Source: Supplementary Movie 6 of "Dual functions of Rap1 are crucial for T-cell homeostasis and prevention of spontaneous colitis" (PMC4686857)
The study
The authors reduce or delete Rap1a and Rap1b in a mouse pro-B cell line (BAF, expressing human LFA-1 and L-selectin) and in mouse T cells, and test how the cells interact with endothelium and how they behave in the animal.

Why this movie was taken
It belongs to a comparison of cell shape between control BAF cells (the companion movie) and BAF cells in which Rap1a and Rap1b are knocked down by shRNA (this movie). According to the paper, cells were examined under static conditions, without flow, and without chemokine. The cells in this experiment carried LifeAct-mCherry, a marker of polymerised actin, but the frames shown are a single greyscale panel that looks like transmitted light, with no visible fluorescence. The printed clock runs from 0 to about 333 s over 60 frames, so about 5.6 s apart. The printed z value appears to be a stage or focus position. There is no scale bar.

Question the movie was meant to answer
How does the outline of a resting cell with little Rap1 behave over several minutes?

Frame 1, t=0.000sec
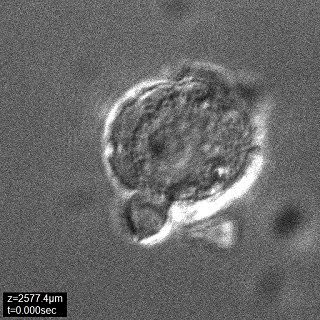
This is a single mouse pro-B cell carrying an shRNA that lowers Rap1a and Rap1b, resting without flow or chemokine. Such a cell is mostly nucleus in a thin rim of cytoplasm, enclosed by a plasma membrane pinned to a contractile actomyosin cortex by linkers such as the ezrin-radixin-moesin proteins. Cortical tension and these attachments normally keep a resting lymphocyte near-round. Rap1 is best known for switching on integrins such as LFA-1 when GTP-loaded, so the movie probes something less familiar: whether it also helps keep the cortex quiet without stimulation.

The cell is already not simply round. A smooth, rounded lobe bulges from one pole through a constricted neck, and its interior is less granular than the organelle-filled body. That is the look of a bleb, where membrane lifts off or the cortex gives way and pressure pushes cytosol out. A lower, broader bulge caps roughly the opposite side, so the cortex may be yielding at more than one site. One frame cannot say whether these lobes are growing, retracting or stable, and an attached cell fragment or a dying cell remains possible. Actin is not visible here; the outline comes from refraction at the cell edge.

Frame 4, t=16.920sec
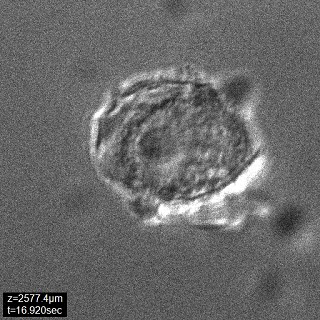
The cell is pulling one bleb back while pushing its edge out elsewhere, so the cortex is being actively remodelled without stimulation. The necked lobe shrinks steadily to a small nub within 17 s, and the broad bulge at the opposite pole flattens. Retraction into the body makes a passively attached fragment or a dying, passively swollen cell less likely. In other blebbing cells, actin and ERM proteins rebuild a cortex under the bare membrane and myosin II then contracts it; that probably happens here, though neither is visible.

Meanwhile, a thin, angular flap beside the shrinking lobe widens along the cell margin, and late in the interval the flank beyond the lobe bulges outward, leaving a less granular zone between the new edge and the organelle-rich body. The flank could be a fresh bleb filled by displaced cytosol. The flap's creased shape could be an actin-driven sheet or ruffle, but by 6-11 s it has a thin outline around clear contents, so a thin-walled membrane pouch is equally possible.

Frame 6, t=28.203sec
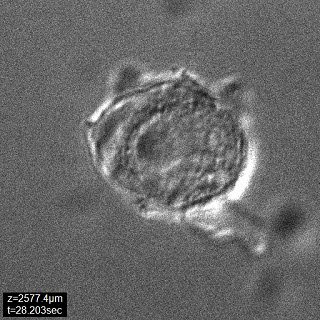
The cell absorbs its old lobe while starting new protrusions elsewhere, so the instability moves around the surface instead of staying at one weak spot. The last nub of the first necked bleb flattens into the margin, and the small lobe at the opposite pole narrows. Between 22.6 and 28.2 s a granule-free, wedge-shaped knob appears beside the bulged flank. Such a quick appearance could be a small bleb, with pressure driving cytosol through a local gap in the cortex or its membrane attachments, but the knob lies out of focus and its wedge shape would also fit a fold of membrane.

The flap instead narrows and lengthens away from the body into a tapered, bright-tipped projection. Actin polymerisation may extend it, but a fold swinging into focus could look similar. The bulged flank keeps its less granular zone yet draws to a sharp corner, which makes a simple pressure-rounded bleb less likely there. The companion control cell, filmed at a similar frame rate, stays round and makes only fine spikes and shallow ripples, so low Rap1 may weaken cortical anchoring here, though this is one cell of each kind.

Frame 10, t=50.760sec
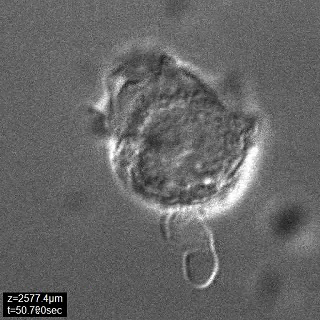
The cell now opens a much larger bulge while its interior stays in place, so the instability is mainly at the surface. The blurred knob beside the old flank changes little until 39.5 s, then a broad dome with few granules replaces it within one 5.6 s step. That abrupt swelling fits a bleb widening as cortex or membrane anchoring gives way. By 50.8 s the dome is shallower against an extended, granular body, so cytoplasm has probably moved in behind it. The sharp corner folds into a small side knob.

From 33.8 s the tapered projection is clearly a thin-walled, bleb-like pouch with clear contents and a smooth, rounded end, which weakens my idea that actin polymerisation extends it. It swings roughly 40° around its base at almost constant length, a little over half the body's width. The dark nuclear spot, probably a nucleolus, moves by less than a tenth of the body's width, and nearby granules also move little, arguing against simple whole-cell rotation. A thin, flexible membrane sheet seen partly edge-on remains possible.

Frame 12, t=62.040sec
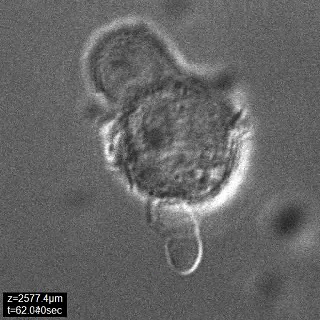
The cell drives a second, larger bleb out of the pole that had just begun to fill, so this site yields repeatedly. The shallow dome becomes a rounded, mostly clear lobe more than half as wide as the body within one 5.6 s step. That speed favours pressure-driven flow through a weak cortex over actin polymerisation at the edge. Expansion then nearly stops: over the next step the lobe becomes grainier and one side of its neck smooths into a shoulder, probably as cytoplasm and small organelles follow. The nucleus, judged by its dark spot, stays in the body.

Behind the lobe, the body becomes narrower and rounder, and bright creases gather on the flank beside the neck. Myosin-driven contraction probably squeezes cytosol into the lobe and leaves slack membrane folded there, although part of the narrowing could be tilt. The thin-walled pouch at the opposite pole persists at similar length, its base sliding along the margin, so it does not follow the same rapid cycle.

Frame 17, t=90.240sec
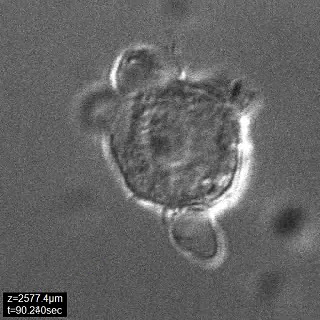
The cell is now retracting its large bleb, and the body behind it refills. Just after the lobe stops expanding, its smooth rim turns rough and puckered, then it shrinks over about 20 s to a small knob. Bleb rims elsewhere crumple this way when a newly assembled actin cortex is contracted by myosin II, which probably happens here. Retraction is much slower than the single-step expansion, as expected if growth is pressure-driven but recovery requires cortex assembly.

As the lobe empties, the body widens and the creased flank becomes smooth by about 79 s, with a less granular zone beneath it. Returning cytosol probably spreads the slack membrane, supporting the idea that the creases were stored surface. A blurred knob near the old neck enlarges, so another site may be yielding above or below focus.

The opposite pouch becomes shorter and broader but stays clear and smooth-edged. It is therefore remodelling slowly, without the puckering of the retracting bleb.

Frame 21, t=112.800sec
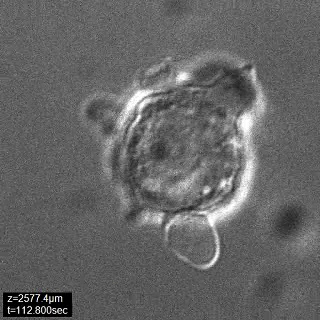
The cell resorbs what is left of its last bleb while a neighbouring stretch of the same pole gives way, so weakness again shifts along the surface. The rimmed knob opposite the pouch crumples into a low fold by about 101 s, as the nearby shoulder draws into a sharp, dark corner. Within the next 5.6 s step, a broad, nearly granule-free dome appears between fold and corner, then enlarges only slightly.

The body's former edge remains visible as a wavy line beneath the dome. This could be cortex left behind when membrane peeled away, favouring lost anchoring over a cortical tear, but a dome overlapping the body at another depth would look similar.

The granular body also pulls in from the flank with the blurred knob, leaving a thin, clearer layer under a double contour; local contraction probably contributes, though tilt could too. That knob breaks up and then becomes distinct again, so its growth remains uncertain. The pouch rounds slightly but persists, outlasting the blebs opposite it.

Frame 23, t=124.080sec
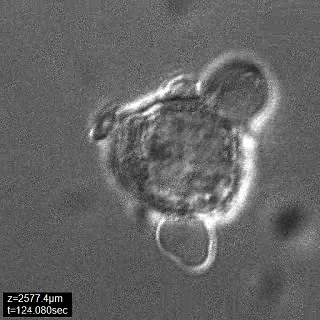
The cell inflates its shallow dome into a full bleb, so this pole gives way again only about 20 s after its last bleb collapsed. By 118 s, within one 5.6 s step, a rounded lobe about half as wide as the body stands on a pinched neck. It has taken in the sharp corner, whose folded membrane probably opened out to supply surface. Over the next step the lobe widens only by about a tenth, so nearly all the inflation was abrupt, as expected when pressurised cytosol enters through a new opening and then meets a limit of membrane or pressure.

The wavy line under the dome is gone by 118 s, leaving only faint streaks near the neck by 124 s. An abandoned cortex breaking down would explain this, but so would the lobe moving to another depth.

Next to the lobe, the flank straightens into a taut edge, perhaps under contraction. The knob at its far end rounds up, then collapses into a crumpled nub, which supports it being a small bleb. Beyond it, granular cytoplasm fills the clearer layer. The opposite pouch persists, slightly dented.

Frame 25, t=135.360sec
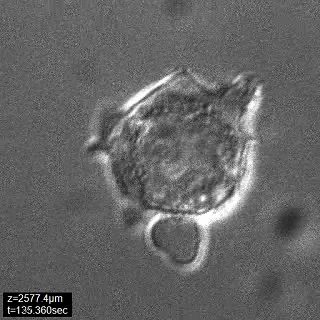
The cell is already pulling its newest bleb back in, so this site's cycle is quicker than the last one. Within one 5.6 s step the round lobe loses its pinched neck, becomes an angular, broad-based shoulder and shows tight creases at its outer corners; by 135 s it narrows to a puckered point. Uneven contraction of a newly built actomyosin cortex would fold the rim this way. The opened neck probably lets cytosol return easily, helping explain why retraction outpaces the earlier 20 s collapse, although a tilt of the lobe could exaggerate the change.

As the lobe shrinks, the adjoining taut flank rises into a peak, leaving a less granular zone beneath it by 135 s. Returning cytosol may be lifting membrane there, but the straight, angular edge suggests tension or actin support rather than a free bleb. The far nub re-expands briefly as a blurred flap, then shows a small spike. The opposite pouch keeps its outer size while its dent deepens and its rim thickens, so it shows no volume loss here; its wall is probably bending and shifting slightly out of focus.

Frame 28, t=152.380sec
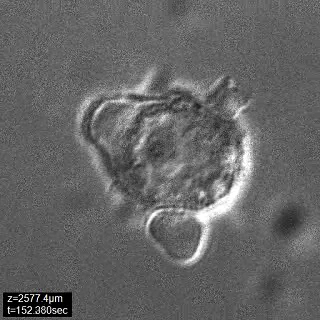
The cell shifts its outflow to the flank's far end, where the crumpled nub gives way and inflates into a rounded, clear bleb by 141 s, within one 5.6 s step, as the old bleb nearby withers. A collapsed bleb site can therefore yield again within seconds, perhaps because its rebuilt cortex is still weak.

This bleb then grows sideways more than outward. By 147 s its base spreads along the flank, and by 152 s it is a broad shoulder without a neck. Membrane probably peels progressively from the cortex at the base. The granular body edge and nucleus stay behind it, while the flank's former peak sinks, leaving a small blurred flap. That lowering suggests the peak was partly pressure-supported rather than held by stable actin.

The older puckered lobe briefly holds a small, clear knob, then shrinks to a ragged fold. The opposite pouch loses its dent and becomes smoothly triangular without a clear change in size, so its wall is flexible.

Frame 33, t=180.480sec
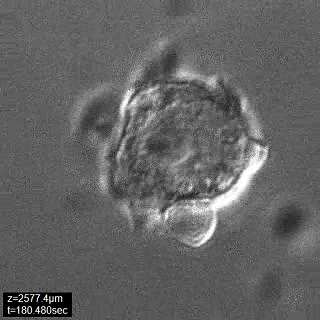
The cell draws its cytoplasm back into a nearly round body, and no large bleb balloons out in focus during these 28 s, a lull after the earlier rapid cycles. Granular material enters the broad shoulder at the flank's far end by 158 s, and the shoulder narrows to a point by 163 s. From 169 s a smooth body edge separates the cytoplasm from a blurred knob, probably the bleb's remnant at another depth. Renewed cortical contraction would explain the rounding, though rotation may contribute.

Surface activity continues on a smaller scale. The older ragged fold sinks into the margin, while the blurred flap on the flank lengthens over several steps; that slower growth could reflect actin assembly or a sheet tilting into view. By 180 s a sharp peak stands on the margin between the old fold and the pouch.

The long-lived pouch keeps its shape until about 169 s, then shortens over two steps. It may be losing volume into the body, but evenly spaced contours now run parallel to its rim, as a curved pouch slipping out of focus would show, so part of the shortening may be tilt.

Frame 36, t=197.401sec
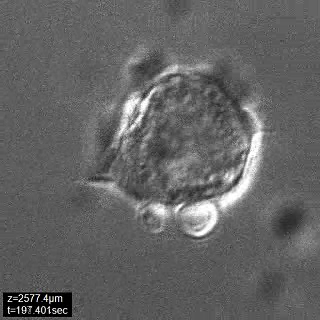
The cell stays in its lull between large blebs, with its surface drawn into corners, folds and small beads. By 186 s the margin is polygonal, with straight stretches between sharp corners, as if cortical tension were pulling membrane taut between fixed points. The blurred knob at the flank's far end fades as a small peak appears below it and lengthens over two steps into a thin spike. That gradual, pointed growth fits actin support or a strand tethered to the substrate better than a bleb, though a fold seen edge-on is possible.

The peak near the pouch instead softens into a rounded shoulder by 197 s, so it was not a lasting structure. Bright, doubled contours on the flank probably mark slack membrane folding.

The long-lived pouch becomes a small, round bead mostly within one step, then holds, so its volume loss is not uniformly slow, unless it tilted. Beside it, a ragged projection rounds into a second bead between 192 and 197 s, probably a small bleb.

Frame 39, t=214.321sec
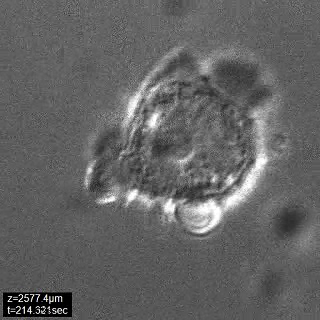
The cell ends its lull, yielding at several sites within 17 s. By 203 s a large, smooth lobe balloons beside the pole opposite the pouch, mostly in one step. It is blurred, so it lies above or below focus; its speed and roundness still fit a pressure-driven bleb. The body edge under it stays straight and granular at 208 s, as if the old cortex were holding organelles back, although overlap in depth could look similar. By 214 s the lobe is smaller and uneven, probably contracting, while a clearer, peaked bulge lifts from the flank beside it.

Below the lobe, on the margin facing away from that flank, a thin, pointed strand juts out at 203 s, loosens into a faint flap by 208 s and leaves a small ring just off the edge by 214 s. It could be a fold or filopodium-like spike that collapses, but it is certainly short-lived.

The earlier thin spike disappears within one step. Granular cytoplasm pushes out a wedge near its base by 208 s, which broadens into a blunt lobe with bright, broken edges by 214 s. The second bead crumples to a ragged strand, then largely vanishes, supporting its reading as a small bleb. The pouch remains as a round bead, so its shrinkage has stalled.

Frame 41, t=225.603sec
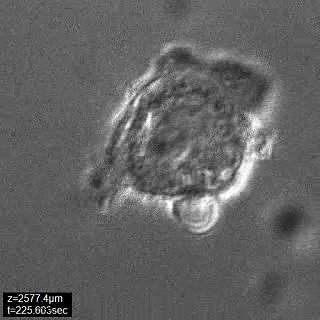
The cell reinflates a partly collapsed bleb while drawing its granular cytoplasm out of the blunt lobe at the flank's far end. Beside the pole opposite the bead, the uneven lobe I read as contracting smooths into a single rounded bulge by 220 s, so that contraction was incomplete or only part of the lobe contracted. By 226 s it is a broader, flatter cap with an angular corner and no clear neck. New cortex may be tightening its rim while cytosol still fills it, though the lobe remains out of focus.

The blunt lobe empties to a thin, ragged tail over both steps. Along the flank, the granular body rounds up behind a clearer layer with several parallel contours, probably slack membrane folding as the body pulls inward; tilt could add to this. The neighbouring peak sharpens, then rounds into a small knob.

The faint ring left where the thin strand stood becomes a crumpled tuft touching the cell, so the strand's membrane is probably being gathered back onto the margin rather than lost as debris. The old bead persists at much the same size.

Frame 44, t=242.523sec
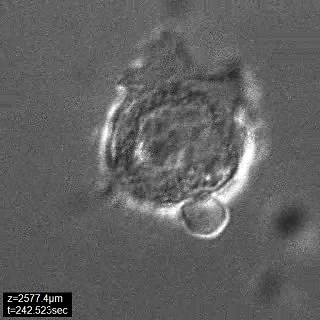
The cell shifts outflow from its collapsing cap to the neighbouring knob, so the same pole keeps yielding in adjacent patches. The cap flattens and by 242 s is a low slope ending in a sharp, dark corner, probably pulled in by a rebuilt, contracting cortex. The knob rises to a blurred peak at 237 s, then a taller, tapered, granule-poor lobe. Returning cytosol could feed it, but its pointed, multi-step growth is less typical of a free bleb, and actin support or a fold at another depth is possible.

Granular cytoplasm also fills the flank's layered zone, and by 242 s its outer edge is smoothly curved with fewer contours, supporting the idea that these were slack membrane folds. The ragged tail briefly carries a thin spike, then shrinks to a stub.

The long-lived bead loses its nested contours and its bright interior together within one step and becomes a crisp, clear sphere only slightly wider than before. That joint change fits the bead moving into focus, so it gives little evidence of refilling; its contours were probably defocus rings rather than wall folds. The tuft on the opposite margin fades.

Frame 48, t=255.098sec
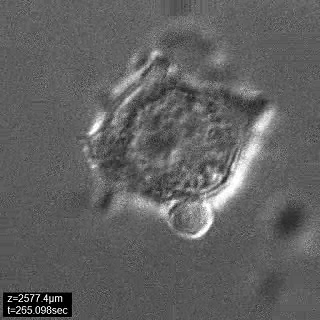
The cell recycles its main blebbing pole again, then spreads back into an angular shape over four steps, or about 23 s (frame spacing implies the last clock reads about 265 s). The tapered lobe breaks into blurred beads and folds by 248 s as the body rounds up, arguing against stable actin support. Within the next step a broad, mottled lobe balloons from the same pole, fast enough to fit a pressure-driven bleb. It shrinks or leaves focus by 259 s, leaving only a blurred cap.

As the lobe fades, the body widens into a sharp corner beside it, with a straight flank running toward the bead. Returning cytosol probably fills this region while cortical tension or a tether holds the edge taut. On the opposite flank, parallel membrane folds persist. Below them, a small clear bleb appears at 259 s and is a ragged fringe one step later.

The long-lived bead slides slightly along the margin and regains faint inner contours without emptying, so these contours are not a reliable sign of volume loss.

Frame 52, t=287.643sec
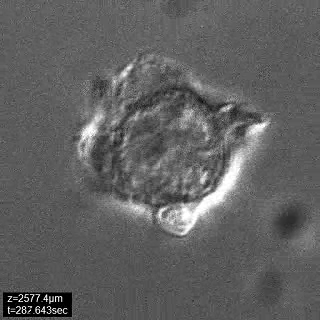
The cell bursts a new bleb out of the creased flank, using the membrane that seemed to be stored there. By 271 s the parallel folds are replaced, within one step, by a smooth, clear dome, strengthening the idea that they were slack surface that a bleb can unfold. The granular body edge stays put beneath it. The rim is already puckered and beaded one step later, probably as new cortex assembles and contracts. Yet the lobe doesn't collapse: by 288 s it is a broad, grainier shoulder, as if cytoplasm entered while the rim tightened.

On the other side, granular cytoplasm withdraws from the sharp corner and the body rounds, leaving a creased, pointed flap whose tip stays extended. That favours a tether or stiff fold over pressure holding the tip out, though actin support is possible.

The long-lived bead becomes smaller and pointed by 282 s, then crumples inside. It is probably losing volume while its membrane is pulled toward the adjoining taut flank, although tilt could contribute. The ragged fringe nearby is resorbed.

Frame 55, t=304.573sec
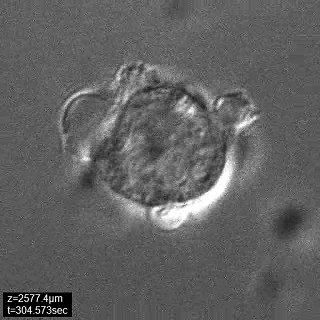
The cell reinflates the grainy shoulder, then passes the outflow to the adjoining flank, with two fast expansions in 17 s. By 293 s the shoulder carries a clear, smooth-rimmed dome, so its tightened cortex held only briefly. The dome is smaller and grainier by 299 s and a ragged fold by 304 s, probably squeezed by new cortex. As it starts to shrink, a small clear bulge shows on the neighbouring flank at 299 s, and in the last step a much larger clear dome opens there, while the granular body edge beneath stays nearly straight. Cytosol expelled from the first bleb may feed the second, and the overlap in time allows this, though a shared rise in pressure would look similar.

On the other side, the pointed flap loses its sharp tip within one step, becoming blunt and then a crumpled, narrow-necked knob. A tether may have released, but the flap was evidently no lasting stiff fold. By 304 s the once-straight flank curves and the long-lived bead loses its point, supporting my guess that tension along that flank was pulling the bead.

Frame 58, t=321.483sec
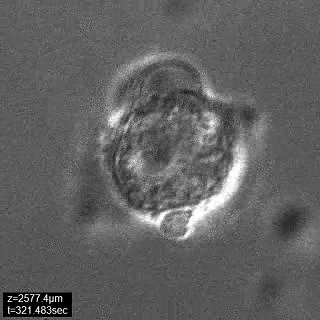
The cell collapses one bleb and opens another along the same margin, repeating its cycle of quick retraction and quicker expansion. The clear flank dome is puckered by 310 s and nearly flat by 316 s, probably crumpled by a contracting new cortex. It leaves parallel contours on that flank, again consistent with stored slack membrane. The adjoining ragged fold sinks as granular cytoplasm pushes out beside it. In the next 5.6 s step a broad, granule-poor dome rises there, with the darker body edge still arched beneath it. Faint arcs inside the dome could be remnants of old cortex or overlapping folds.

On the other side, the crumpled knob rounds into a smooth ball on a narrow neck, then loses its shape as a blurred flap and shrinks. The long-lived bead crumples by 316 s but becomes a larger, clear lobe as the dome rises. Refilling at opposite sides favours a shared pressure rise over local flow between neighbouring blebs, although the interior's altered texture suggests that tilt or focus also changed.

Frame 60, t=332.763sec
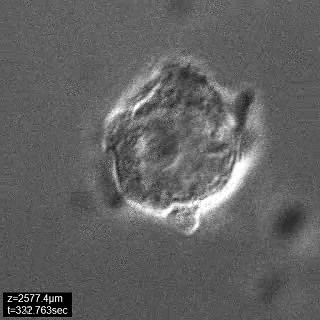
The cell fills its newest bleb with cytoplasm and reels it in, ending the movie still unsettled. By 327 s granular material has entered the clear dome, its neck is gone and only one end of the dark arched body edge remains, as if the old cortex were breaking down, though a focus change could hide it. By 333 s the dome is a blunt peak with straight flanks and a bright crease along one side, probably slack membrane folded as new cortex contracts. The ragged fold on the creased flank becomes a small angular shoulder, and the blurred flap opposite lengthens.

The long-lived bead barely changes while the dome fills, then turns angular and pointed, which weakens my idea that shared pressure links the two.

Over 333 s this resting cell never keeps a stable outline, yet retracts nearly every bleb. The companion control cell, sampled at almost the same interval for 552 s, stays round and makes only fine spikes and shallow ripples. The contrast fits a weakly anchored or weakened but repairable cortex when Rap1 is low, although one cell of each kind cannot prove the cause.

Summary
A resting lymphocyte stays near-round while its actomyosin cortex is anchored to the membrane and balances internal pressure. In other cells, blebs form where that cortex or anchoring fails, then retract as actin, ERM proteins and myosin II rebuild it. This Rap1-knockdown cell probably does the same, although no molecule is visible here. It starts with a necked lobe (0 s) and retracts it to a nub by 17 s. Neighbouring patches of the opposite pole then yield repeatedly: large lobes appear at about 45, 56, 107-118 and 254 s, usually within one 5.6 s step, then pucker and shrink over about 10-30 s. Typical bleb cycles are described as slower, 10-30 s to expand and 1-2 min to retract (PMC4632591). The flank's far end blebs at 141 s. A lull at about 163-197 s leaves corners, folds and beads, before renewed blebbing from 203 s, including on the creased flank (271, 293 and 304 s). Meanwhile a clear pouch persists and changes size more slowly. The nucleus stays in the body. At 333 s the cell is still angular and has a retracting dome.

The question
In this cell the resting outline is persistently unstable. It sends out rounded blebs, angular flaps and transient spikes without flow or added chemokine, and retracts most of them without travelling. Expansion at 56, 118, 203 and 271 s, retraction at 67-90 and 130-135 s, and ongoing change to 333 s show this. The companion control cell stays round for 552 s, with only fine spikes and shallow ripples: its outline radius varies by about 4% around the cell, against roughly 11% here even where the largest lobes escaped tracing. That contrast supports a role for Rap1 in keeping the resting cortex quiet, but it is one cell of each kind; more cells and Rap1 re-expression are needed. The mechanism stays open. In companion movies of Rap1-null effector T cells, one carrying the ezrin mutant T567E is rounder and smoother than a control Rap1-null cell edged with ragged sheets, which favours weak membrane-cortex anchoring. But T cells also bleb when reduced Arp2/3 weakens the cortex itself (PMC7028084), and Dictyostelium lacking the linker TalA did not bleb profusely, contrary to expectation (PMC12699424, a preprint). Unseen actin, a single focal plane and possible early cell damage also limit the reading, although repeated retraction argues against simple passive swelling.

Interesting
First, one clear pouch outlives every other bleb. It can be followed back to a flap present at 0 s, is plainly thin-walled from 34 s and lasts to the end. It narrows from just under half to about a third of the body's width between 169 and 186 s, and is smaller again late on. It may lack an effective contractile cortex, perhaps at a polarised site. I am fairly sure it persists, but unsure why, and its nested contours are probably defocus rings, so its volume changes are uncertain. Three-dimensional imaging of LifeAct-mCherry with tagged myosin II and ezrin would test this.

Second, a creased flank inflates into a smooth dome within one step (271 s), and parallel contours return after a later dome collapses (316 s). Folds may store membrane for the next bleb, as has been hypothesised for surface wrinkles (PMC4632591). I am moderately confident; tilt could mimic folds. Three-dimensional membrane imaging, with caveolae and endocytosis markers, would test it.

Third, a granular body edge often remains beneath a new dome (107, 271, 304 and 321 s). This suggests membrane peeling from intact cortex, hence weak anchoring, rather than a cortical tear. My confidence is low to moderate because of overlap in depth. Fast actin-membrane imaging, phospho-ERM staining and active ezrin expression in these cells could distinguish them.

